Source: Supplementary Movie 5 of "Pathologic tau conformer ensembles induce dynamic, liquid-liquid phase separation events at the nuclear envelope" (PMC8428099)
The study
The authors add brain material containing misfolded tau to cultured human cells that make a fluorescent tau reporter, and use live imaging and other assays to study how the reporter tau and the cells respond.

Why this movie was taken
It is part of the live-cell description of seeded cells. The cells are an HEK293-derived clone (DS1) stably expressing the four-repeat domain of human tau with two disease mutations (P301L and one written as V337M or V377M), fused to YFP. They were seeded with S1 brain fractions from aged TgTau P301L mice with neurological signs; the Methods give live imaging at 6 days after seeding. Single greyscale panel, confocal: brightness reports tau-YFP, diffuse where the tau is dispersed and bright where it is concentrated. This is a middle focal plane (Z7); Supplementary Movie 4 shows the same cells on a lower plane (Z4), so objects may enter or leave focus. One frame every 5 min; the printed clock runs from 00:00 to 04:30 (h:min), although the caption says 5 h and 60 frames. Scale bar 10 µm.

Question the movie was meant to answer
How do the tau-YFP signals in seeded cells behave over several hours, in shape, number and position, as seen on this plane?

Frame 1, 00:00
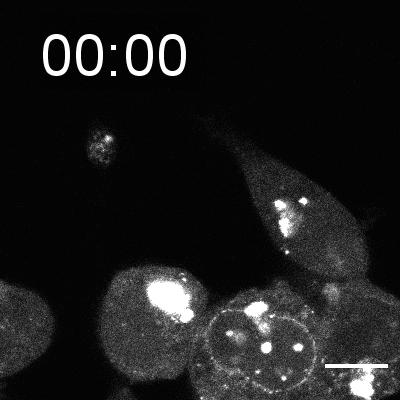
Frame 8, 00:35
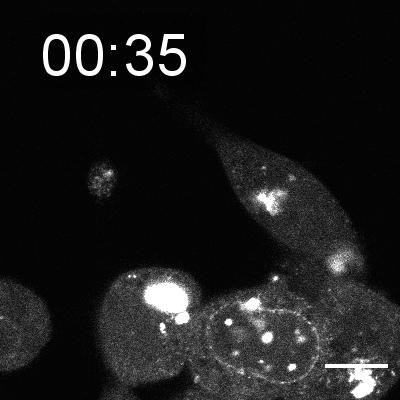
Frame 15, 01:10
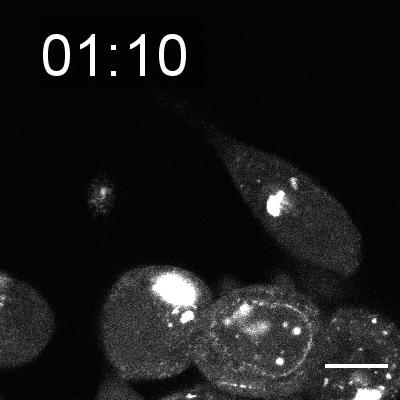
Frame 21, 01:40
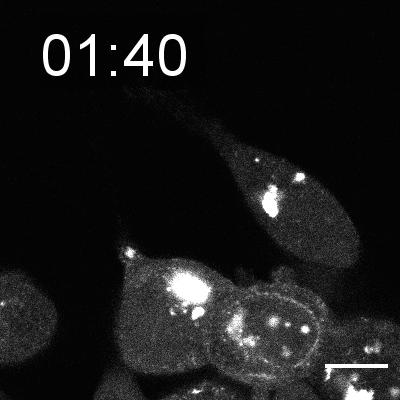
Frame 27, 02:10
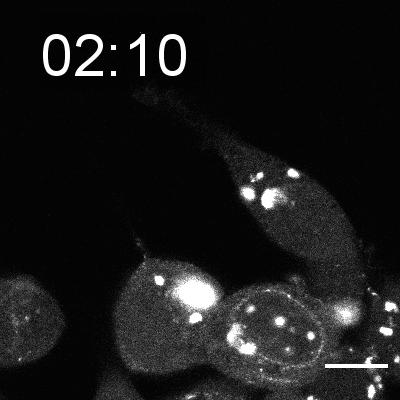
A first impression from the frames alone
Tau cargoes in two touching cells turn in opposite senses, like meshed gears. Seen: in the rounded cell the lobe goes from the neighbour-facing side of the giant inclusion (00:00), to beneath it (about 02:10-02:40), to its far lower side (04:30). Both objects also shift clockwise relative to the cell outline. In the neighbour the edge deposit goes from above the nucleus, to the side facing the rounded cell (01:40), to below it (02:50), which is anticlockwise. From 02:25 the nuclear foci turn anticlockwise too. At the shared contact both contents therefore move the same way. Inference: traction or cortical flow across the contact could couple rotation of the two cell interiors. The notes treat each cell alone. Weakness: this is one cell pair, the giant inclusion and cell also translate, and the neighbour's foci turn the other way from 01:20 to 02:25.

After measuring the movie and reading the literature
Tau clumps shift separately, not like meshed gears
In one pair of touching cells the tau clumps end up displaced in opposite senses, but the neighbour's nucleus for a time turns against its own clump, the two sides of the contact do not move alike, and a second pair shows no link, so the movies give no good evidence that the cells' interiors are geared together.

The tests the gear idea needs came out against it or could not be run: temporal coupling was found in 0 of 2 touching pairs, and 3D tracking, junction block and myosin inhibition are not available in these movies.

What the reader saw is partly there. In one rounded cell, relative to the centroid of its outline, the giant inclusion shifted 43 degrees clockwise and its lobe 81 degrees; the lobe moved 64 degrees clockwise about the inclusion. In the neighbour, the deposit went about 170 degrees anticlockwise about the central nuclear focus, and the lower plane shows the same path. Net senses are opposite, in 1 of 1 pair.

Three measurements undo the meshing. First, the lobe hardly moved in the image, 13 px right and 2 px down from frame 11 to 55, while the inclusion moved 53 px right and the cell centroid 35 px right and 34 px up. Much of its turning is the cell and inclusion moving past it. Second, the contact sides did not move alike: over frames 11-33 the deposit moved 52 px down, the lobe 4 and the inclusion 0. Third, the neighbour has no single turning interior. Between frames 13 and 25 the nucleus turned 23-24 degrees clockwise on two focus lines while the deposit went 65 degrees anticlockwise (all).

Some measurements lean the other way. In frames 11-19 the lobe turned 26 degrees clockwise about the inclusion while the deposit made its biggest move; part of that lobe value is interpolated. After frame 25 nucleus and deposit both go anticlockwise. The lobe's step correlations with the deposit are weakly negative (-0.16 and -0.29), as gearing would predict; the inclusion's is +0.11.

In a second touching pair, Movie 11, steps had the same sign in 6 of 12 intervals, correlation -0.23, permutation p about 0.48. Its centres are coarse, so weak coupling could be missed. Movie 14 was inconclusive.

The best reading is independent movement: translation and shape change in one cell, and travel of a juxtanuclear deposit in the other. The cause is untested. Tilt may contribute, and two planes cannot remove it.

The source passages describe fusion, nanotube transfer and nuclear-envelope tau, not turning; Fig. 1b shows these cells with arrows only on the transferred particle. The nearest paper opened, PMC12387757, reports nuclear and cytoplasmic rotation in one direction in isolated epithelial cells. Searches returned no gear-like pair, but this movie does not supply one. Interest is low.

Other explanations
1. Gear-like coupling across the contact: predicts simultaneous opposite turning and matched motion at the contact. Against: 52 versus 0-4 px, weak step correlation, no link in Movie 11. For: opposite net senses and the frame 11-19 lobe-about-inclusion change. About 4%.
2. Rolling or tilt in 3D. For: foci blur and return, nuclear lobes change shape. Against as sole cause: the deposit makes the same travel on both planes, 3 um apart. About 6% as main cause, a possible contributor to the rest; two planes cannot exclude it.
3. The nucleus carries its deposit round. Against: opposite senses over frames 13-25. For: same sense after 25. About 5% as main cause.
4. Stage drift: a common shift cannot change angles between objects in one cell. Rejected.

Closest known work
PMC12387757 (opened by keyword passages): isolated Caco-2-type epithelial cells; nucleus rotates, always clockwise, with cytoplasm circulating in the same direction, driven by dorsal concentric actomyosin. Same: turning of nucleus and cell contents. Differs: single isolated cells, nucleus and cytoplasm turn together; here the nucleus rocks and a deposit moves against it over frames 13-25, in touching cells.
PMC8428099 (source, opened): same cells; reports inclusion movement, fusion and transfer, not turning or coupling.
Abstracts only, not opened: PMC6237597 (nuclear rotation in confluent Caco-2), PMC4269833 (counter-rotating cortical flow within one worm zygote), PMC9943890 (collective rotation of T84 colonies).
Left as new: no coupling claim survives. A juxtanuclear deposit going round the nuclear edge partly against nuclear motion is one cell, mechanism unknown.

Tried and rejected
Automatic linking swapped tracks, so component tables were linked by hand for a check, with interpolated gaps stated above. Neighbour outline segmentation failed; the central nuclear focus served as centre. The lobe is merged with the inclusion on most frames before 11 and was left out of the angles. An earlier comparison using nuclear frame 17 was replaced by frame 13 because the left focus is interpolated at 17. Coupling in Movie 11: no correlation. Drift and duplicated frames: not supported.

